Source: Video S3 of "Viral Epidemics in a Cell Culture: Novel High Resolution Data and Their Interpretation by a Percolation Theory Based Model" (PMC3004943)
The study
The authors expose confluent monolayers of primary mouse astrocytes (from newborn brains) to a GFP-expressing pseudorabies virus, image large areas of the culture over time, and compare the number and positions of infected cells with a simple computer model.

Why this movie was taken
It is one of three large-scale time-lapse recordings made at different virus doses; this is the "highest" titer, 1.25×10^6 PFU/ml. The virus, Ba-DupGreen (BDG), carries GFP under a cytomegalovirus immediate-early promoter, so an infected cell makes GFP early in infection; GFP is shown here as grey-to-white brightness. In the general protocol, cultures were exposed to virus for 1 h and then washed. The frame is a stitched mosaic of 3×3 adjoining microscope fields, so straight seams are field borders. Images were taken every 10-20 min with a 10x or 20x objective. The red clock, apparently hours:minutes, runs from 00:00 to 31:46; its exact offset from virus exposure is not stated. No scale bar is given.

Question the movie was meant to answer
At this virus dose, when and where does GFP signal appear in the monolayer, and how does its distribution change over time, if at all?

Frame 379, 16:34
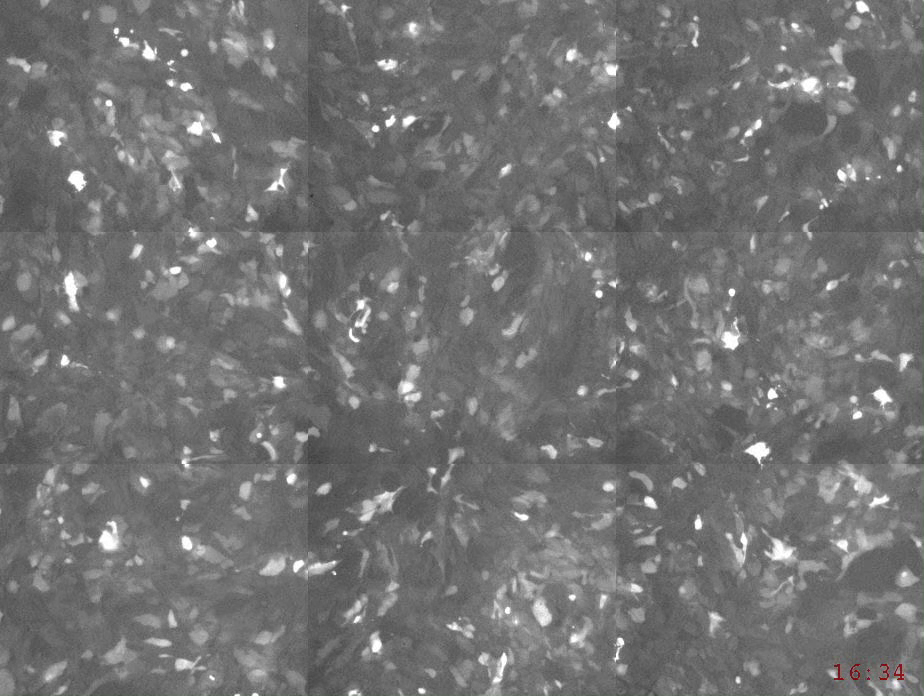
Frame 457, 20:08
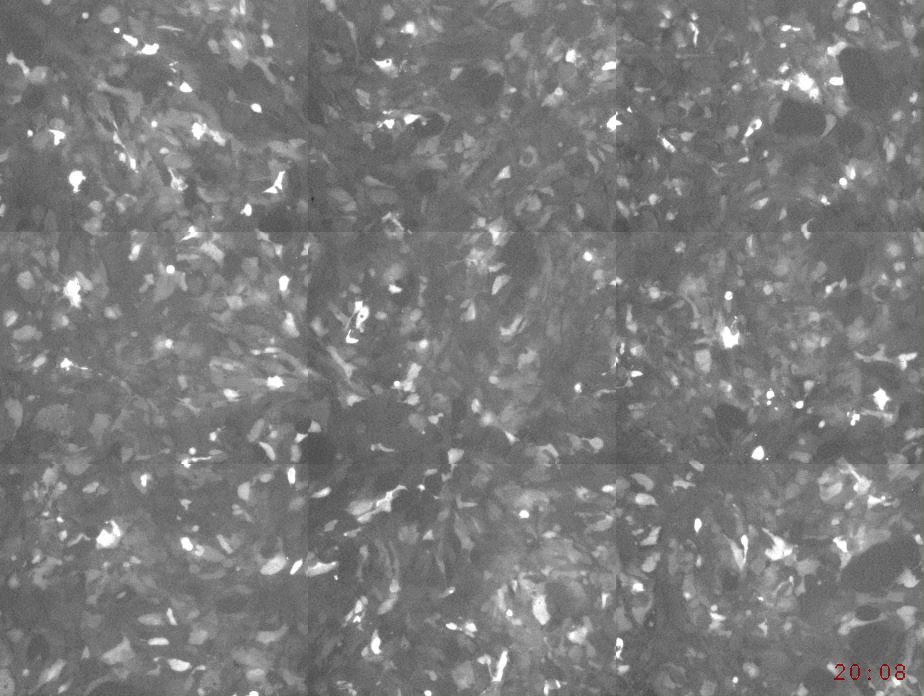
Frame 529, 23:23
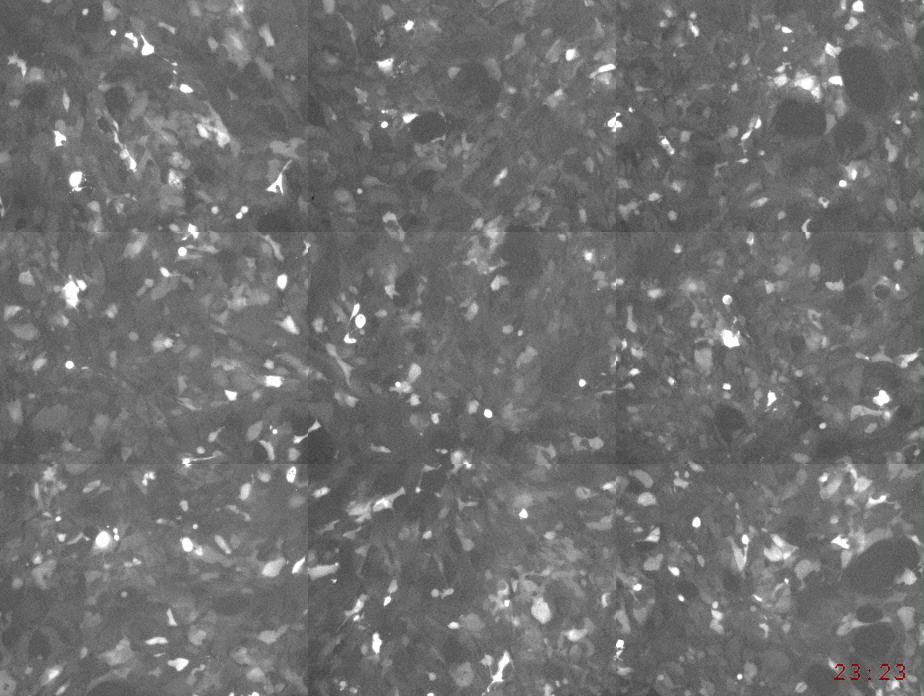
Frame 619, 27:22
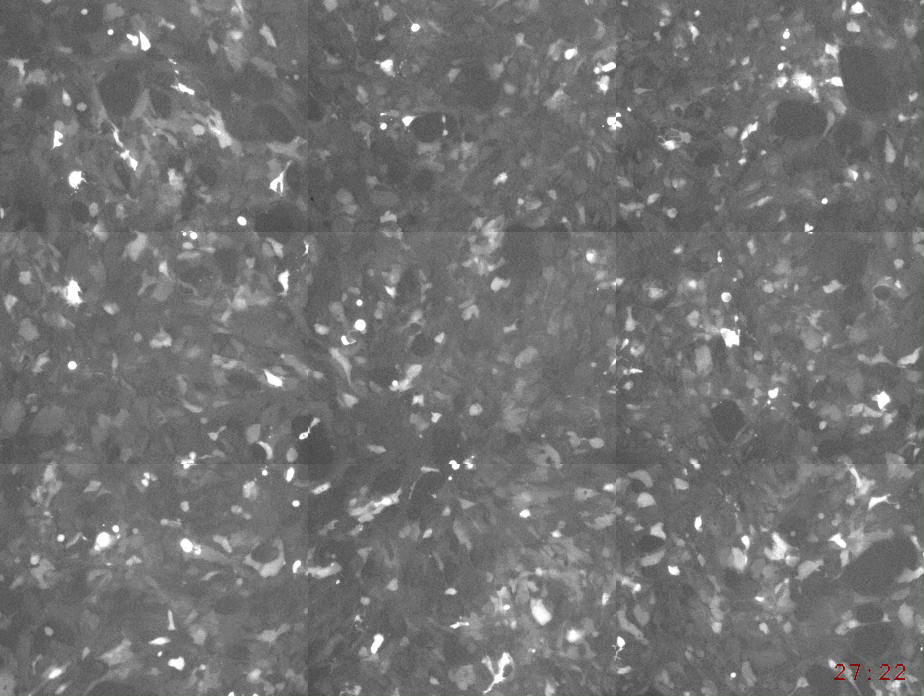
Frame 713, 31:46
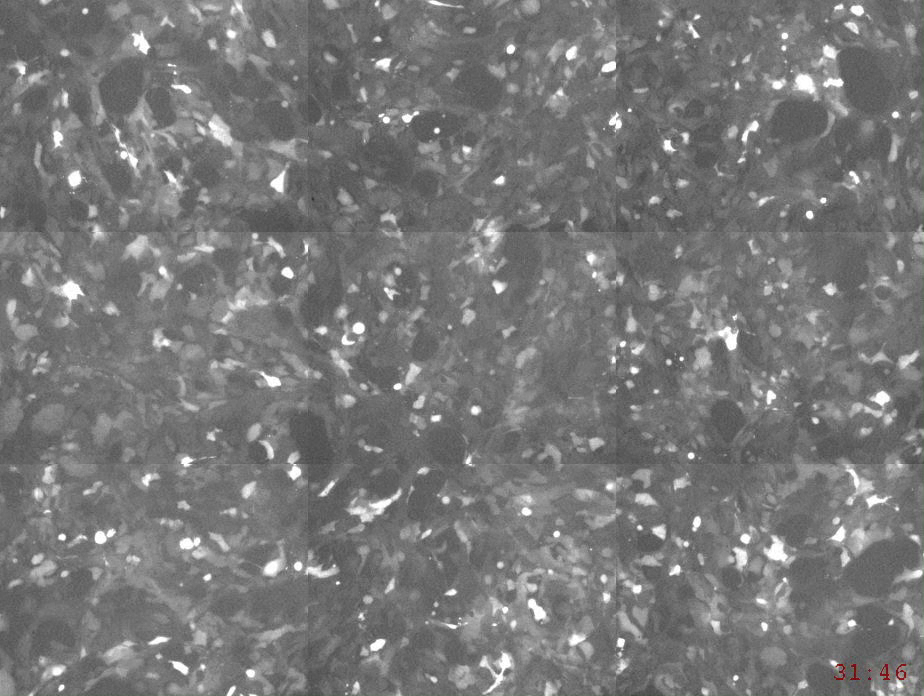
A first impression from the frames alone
Smooth-rimmed openings grow in the infected sheet, and two enlarge when the cell bridging them contracts and is lost. Seen: dark smooth-edged areas appear from about 13:22 and are definite openings by 15:51 in the upper right. Stretched cells outline them. A bridging astrocyte in the upper left contracts and is gone by 25:11, and one at the left-central/central seam is gone by 29:11; each time a larger, smoother hole follows. Established: PRV dismantles stress fibres in epithelial cells. Inference: residual contractility pulls on a sheet with failing adhesions, so loss of a few infected tether cells, rather than local infection density, may decide where the sheet tears. The background concerns infected-cell counts and positions and does not mention mechanical failure.

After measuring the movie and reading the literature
Smooth gaps open in virus-infected cell sheet
Smooth-edged dark gaps appear in a virus-infected layer of brain support cells, and in the two cases followed, neighbouring gaps merged when the one cell spanning them shrank and vanished, with no further tear afterwards.

What could not be tested comes first. This movie has no phase channel, no uninfected control and no force measurement, so emptiness of the gaps, a viral cause and tension are inferences. One test came out partly against the simple story: of 32 final gap regions, only 12 had clearly been covered by GFP-bright cells, 11 partly and 9 never, while 90% of shifted control sites passed. Some dark areas may be uninfected or long-standing, and the early onset may be onset of visibility. The lower-right gap is not shown to open.

Some openings are nevertheless real. In the upper right, faint cells covering an area at frames 345-353 clear by 385, leaving a dark region beside reshaped bright cells; its signal settles at the pre-infection floor and its area grows from 1685 to 2410 px. In the upper left, signal falls from 152 to about 95, and the site had been lit over 96% of its core.

Two spanning cells were followed, and both shortened and vanished. The upper-left cell frees its right end, brightens as it shrinks from 34.5 to 20.6 px and is gone one interval later. The seam cell shrinks from 30 to 13 px and disappears, with some distortion by stitching. Shortening after one end lets go suggests tension.

Dark area rises from 955 to about 1690 px and from about 1400 to 1860 px, then stays flat. Much of this is two gaps and the strand's footprint becoming one. The largest measured rim shift is 3 px on one side; kymographs show nearly straight edges. Further spreading followed neither loss (0 of 2). Gaps existed on both sides of each strand beforehand, and the largest upper-right gap cleared with no strand seen. In the medium-dose movie, gaps enlarge while strands between them remain. Spanning-cell loss therefore merges gaps in these two cases; that it decides where the sheet tears is unsupported. Infection density cannot be dismissed either.

Gaps recur in the medium-dose movie and weakly at low dose, without a dose order. The source passages and figures viewed do not discuss gaps or strands. The nearest opened study describes cells tearing off across holes, with hole width then stabilising, in uninfected smooth muscle. Contraction and detachment are ordinary herpesvirus damage (abstract). What remains is a small new example of known behaviour.

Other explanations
1. Dark areas are uninfected or dim cells revealed as neighbours light up. About 20% as main explanation for the named gaps; quite possible for many others. For: 9 of 32 final gaps in S3 and 16 of 52 in S2 never passed the lit test; in S3, gap regions were already dim, mean rank 0.42 at frame 145 and 0.29 at 289 (0.5 expected, SE 0.05). The 13:22 onset may therefore be onset of visibility. Against: 12 of 32 (S3) and 20 of 52 (S2) were clearly lit first; upper-left signal falls from 152 to about 95.
2. Illumination, seam or focus artefact. Under 5%: 30 of 32 gaps persist and rims are cell-shaped; the seam strand's kink is partly stitching.
3. Spontaneous contraction without virus. About 20%, untested: no mock movie. Detected gap fraction is not monotonic with dose: 2.2% (S1, 37:28), 7.2% (S2, 31:45), 4.5% (S3, 31:46), though detection depends on contrast.
4. Tether-controlled tearing (first reader). About 5-10%: n = 2, timing and plateau against.
These shares are judgements and overlap.

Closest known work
Nearest opened: PMC10008632 (keyword passages). In smooth muscle sheets holes open, cells extending over the hole tear off, and this releases tension and stabilises hole width. Same: strained cells across a hole, their loss, then a plateau. Different: uninfected smooth muscle at high density, phase imaging, fracture model. Left as new: only two examples in a PRV-infected astrocyte sheet, without force data.
PMC7694389 (keyword passages): PRV US3 breaks down stress fibres and forms nanotubes; molecular, not sheet-scale.
Not opened, abstracts only: PMC12031265 (EHV-8: contraction and detachment); PMC5686157 (cytomegalovirus rounding); PMC13469578 (spontaneous holes in MDCK monolayers).

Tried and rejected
- Automatic gap area before about frame 360 (upper right) or 400 (elsewhere): mask follows uninfected dark sheet; not used, except gap 2's start value at 337, which is uncertain for this reason.
- Gap fraction as dose comparison: threshold follows contrast and the overlay misses obvious gaps.
- Early GFP as predictor: future gaps dimmer, but sites were selected for late darkness; it cannot show infection density is irrelevant.
- Lit-before-dark test: 12 of 32 and 20 of 52 pass; it went against my general claim, so I narrowed it. Control sites 0.90 and 0.86. It can miss gaps that opened before the window or overlap moving rims; the visibly clearing gap 1 scores only 0.63.
- Vanishing bright blobs: 43 over 39 intervals among about 170-250, so loss of bright cells is common and two bridge losses are not exceptional; not checked by eye.
- North rim rays: unstable, kymographs used.

